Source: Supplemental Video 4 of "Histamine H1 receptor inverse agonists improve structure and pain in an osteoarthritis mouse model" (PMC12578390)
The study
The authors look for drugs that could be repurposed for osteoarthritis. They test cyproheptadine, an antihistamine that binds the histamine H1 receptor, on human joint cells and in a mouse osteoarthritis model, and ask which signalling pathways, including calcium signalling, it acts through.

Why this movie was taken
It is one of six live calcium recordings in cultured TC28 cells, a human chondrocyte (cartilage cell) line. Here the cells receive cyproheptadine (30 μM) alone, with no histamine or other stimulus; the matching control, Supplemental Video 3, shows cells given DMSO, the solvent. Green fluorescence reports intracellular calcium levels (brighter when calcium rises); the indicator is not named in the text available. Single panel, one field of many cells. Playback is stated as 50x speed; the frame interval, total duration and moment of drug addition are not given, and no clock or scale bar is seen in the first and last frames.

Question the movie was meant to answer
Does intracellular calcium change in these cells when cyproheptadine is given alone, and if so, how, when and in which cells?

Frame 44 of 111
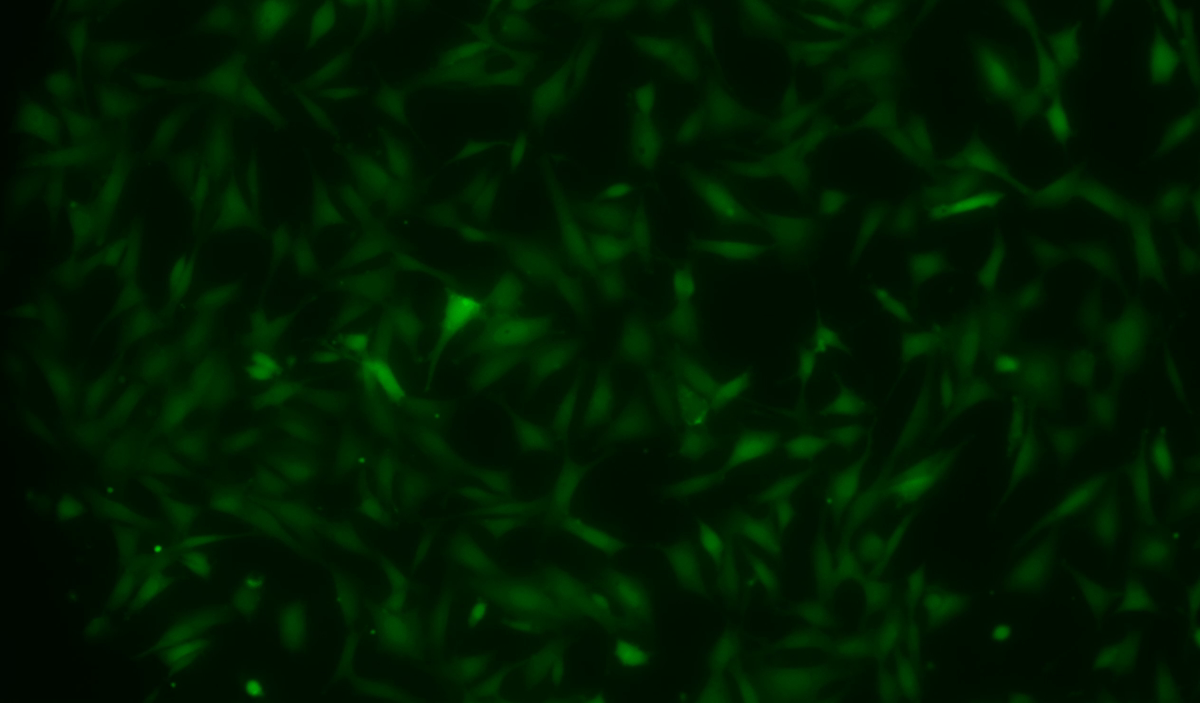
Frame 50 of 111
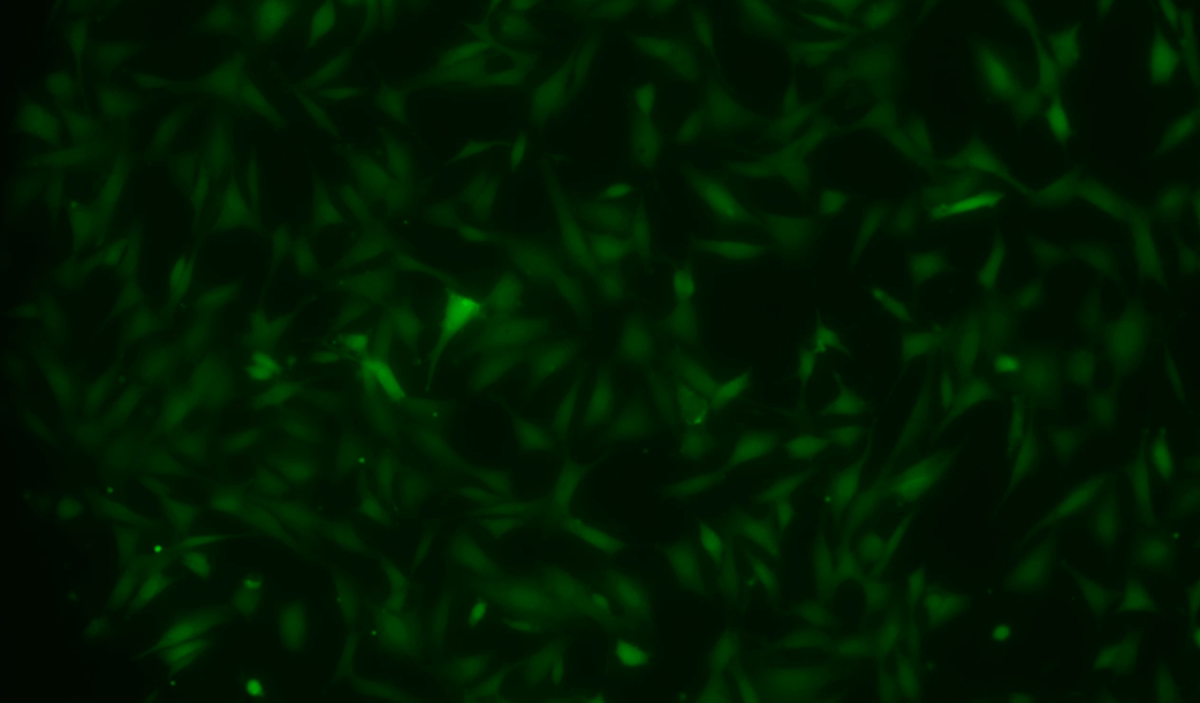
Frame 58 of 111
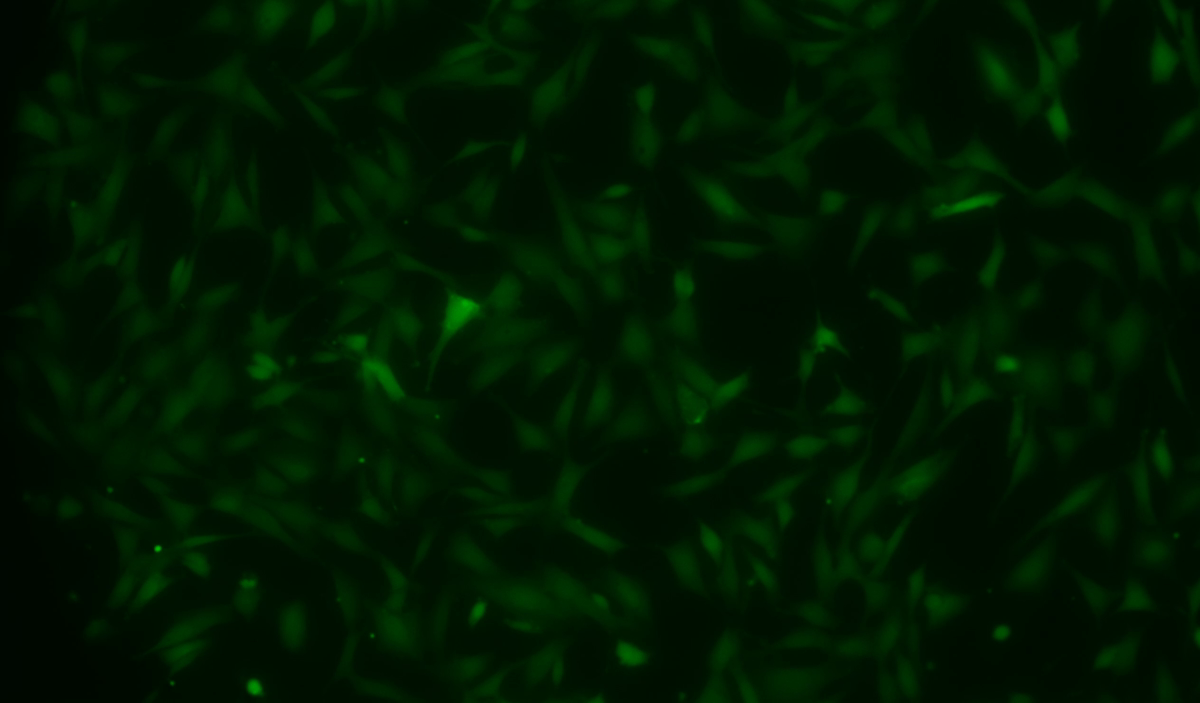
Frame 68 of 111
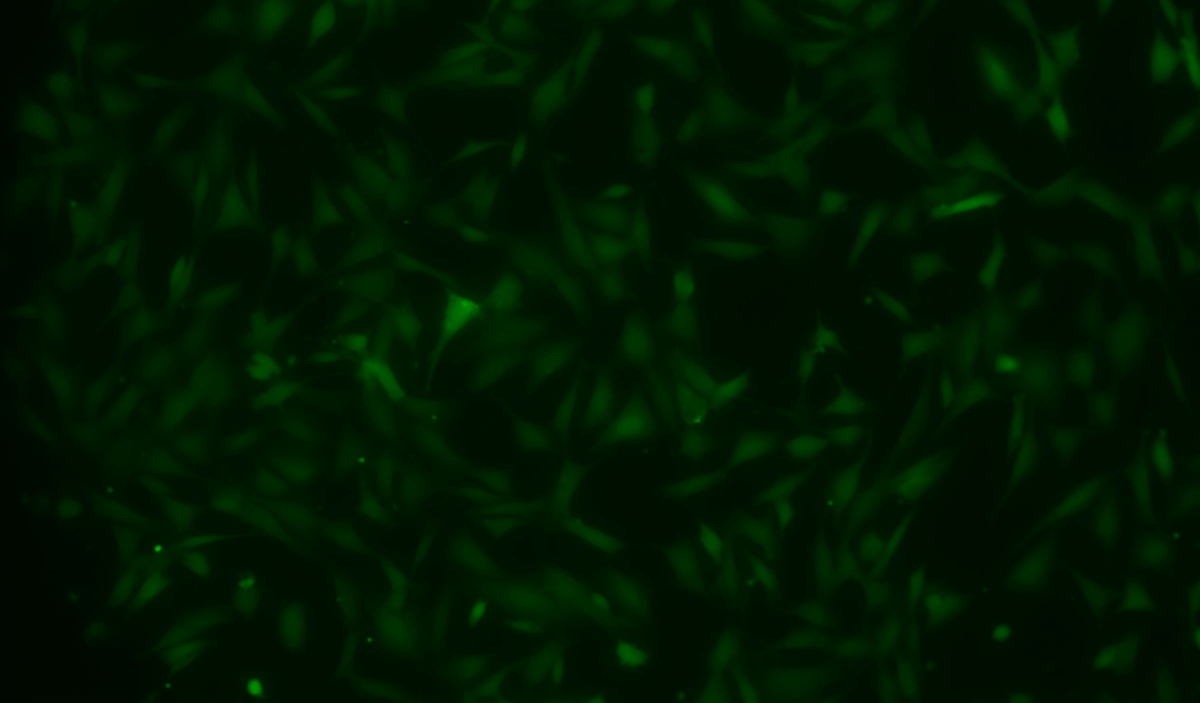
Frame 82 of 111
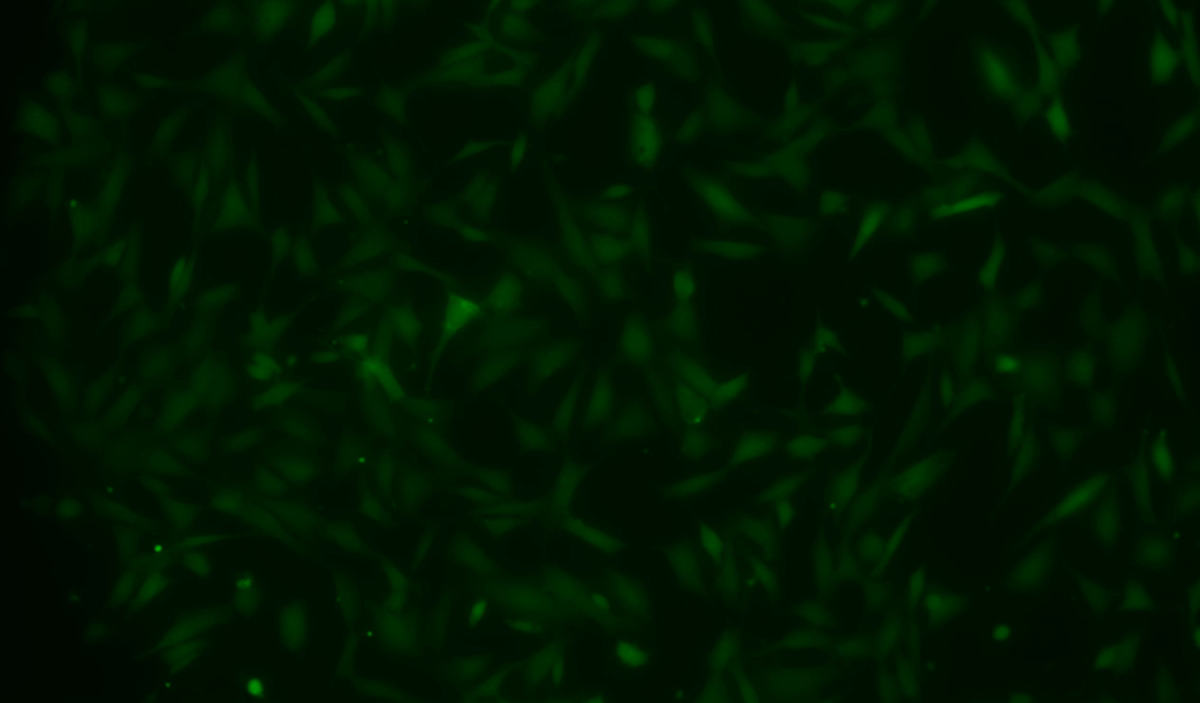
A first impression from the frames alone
Strong store-like pulses survive long after the drug, which sits awkwardly with simple store depletion. Seen: after the likely addition the spindle-shaped cell fires near frames 40 and 107, the last nearly as strong as its first pulse, and the vacuolated cell fires four times up to frames 101-104. Comparison from the notes: pretreated cells hardly respond to histamine and rise only about 1.35-fold with thapsigargin against 3-fold. Inference: if these pulses are ER release, at least some cells keep filled stores and working release channels. Loss of the histamine response then fits H1 block, while the small thapsigargin response needs another cause, such as reduced entry, faster export or slower leak. Pretreatment time in the other movies may differ.

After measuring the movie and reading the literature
Late calcium pulses also occur without the drug
A few cartilage cells (about 11 of 260 outlined regions) keep giving strong calcium pulses for up to five minutes after cyproheptadine is added, but cells given only solvent pulse at least as often, so most of these look like ordinary spontaneous pulses rather than a drug response or a test of calcium stores.

What cannot be tested comes first: these files hold no measurement of ER calcium, no calcium-free condition and no H1-independent agonist, so the store argument stays an inference.

The pulses are real. At 3 s per frame, with drug after 30 s, the spindle-shaped cell peaks at frames 12, 40 and 109 and the vacuolated cell at 36, 53, 86 and 101-105. They are stationary, cell-shaped, unsaturated and far above noise. One correction: the spindle cell's first pulse begins at frame 8-9, before the drug.

The solvent control changes the meaning. After frame 40, 8-11 of 260 regions pulse with drug and 13-26 of 270 with DMSO alone, with similar height (1.63 and 1.65). Late starters are also no rarer with DMSO. So most late pulses are best read as spontaneous activity. One measurement goes against this: the vacuolated cell pulsed about four times after the drug and its pulses grew, whereas no DMSO region was counted more than twice. It is one cell.

Does the drug thin the pulses? Not securely: five comparisons all lean that way, but only one has p below 0.05 (0.008; others 0.07 to 0.44), and there is one well each. After 1 h of drug, late pulses are 0 and at most 1 in 382 and 374 regions, though injected pulses are recovered fully. Yet before stimulation the contrast with DMSO-pretreated wells is 0-1 of 756 against 3-8 of 815 (p 0.04 to 0.25), and one of those DMSO wells was silent. Density and well may contribute.

For stores: if pulses are IP3-receptor release, the 8-11 regions that fired hold releasable calcium at that time. Entry was not excluded, and the thapsigargin movie had too few prior pulses to help. The weak histamine and thapsigargin responses were recorded after about 1 h, when almost nothing pulses, so these early cells do not bear on them directly. The authors argue for retained ER calcium, not depletion. A separate cause for the small thapsigargin rise remains a fair, open question.

The paper plots well averages (Figs 6F-H, 7C); the supplement search found no further calcium traces, and I found no description of single-cell pulses. The nearest paper, PMC7355758, shows that an H1 inverse agonist reduces but does not abolish resting oscillations in HeLa cells; PMC5719003 shows spontaneous peaks in human chondrocytes. What is new is only the single-cell count in this setting. The useful next test is an hour-long recording at matched density with cyproheptadine, a neutral H1 antagonist and H1 knockdown, ending with ionomycin in calcium-free medium.

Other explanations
1) Drug-triggered pulsing in particular cells: about 15%. For: the vacuolated cell, 1 of 260 regions, silent before and repeating about 4 times. Against: fewer late pulsing regions than DMSO at every threshold. 2) Calcium entry rather than ER release as the source: about 25%, compatible with the main reading. For ER: low RYR and high ITPR3 message (in primary chondrocytes, not TC28; Fig 6B-C). Video 5 has no clear pulse after frame 49 on thapsigargin, but only 2-8 events before it, so weak. 3) Added slow suppression of pulsing by the drug: about 35%. For: late events 12 v 30 (p 0.008) and 12 v 24 (p 0.07). Against: 11 v 16 (p 0.44), 8 v 13 (p 0.39), 13 v 21 (p 0.23). After 1 h, before any stimulus: 0-1 of 756 regions (drug) v 3-8 of 815 (DMSO), p 0.04-0.25; the DMSO events all come from Video 5, none from Video 1. Regions are treated as independent, which overstates certainty with one well each. 4) Artefact (drifting debris, splice, focus, bleaching): under 3% for the two named cells; rises are stationary and cover over 80% of the region.

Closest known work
PMC7355758 (opened), the nearest: resting HeLa cells show Fluo-8 oscillations attributed to constitutive H1 activity; the inverse agonist bilastine lowers their frequency only partly (10.1 to 7.6 per 20 min) after 3 h; rupatadine does not. Same: resting pulses persist under an H1 inverse agonist. Differs: cell type, drug, dose, no first-minutes record. PMC5719003 (opened): spontaneous repeated peaks in human chondrocytes in cartilage; deep-zone peaks survive without external calcium, superficial ones vanish. Same: unstimulated chondrocyte pulses. Differs: tissue, no drug. PMC4580325 (opened): density changes HeLa stores and histamine oscillations, a warning for comparing wells. PMC7860125 (abstract only): lysosomal agents inhibit store-operated entry, a lead only. PMC12578390 (source, opened). Left as new: only the single-cell count in TC28 during the first 5 min of cyproheptadine.

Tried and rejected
Excess of late pulses with drug: not found at any of four thresholds or with the F0-based detector. Acute suppression: only 1 of 5 counts has p below 0.05. Abolition by 1 h drug: the detector recovers all injected pulses in Videos 2 and 6, so the silence is real, but Video 1 (DMSO, 0 of 438 before histamine) is silent too. Thapsigargin as proof of ER origin: too few earlier pulses. Rate before v after drug: only 8 usable baseline frames. First count split one cell into several regions and included slow drug rises; replaced by merged counts.

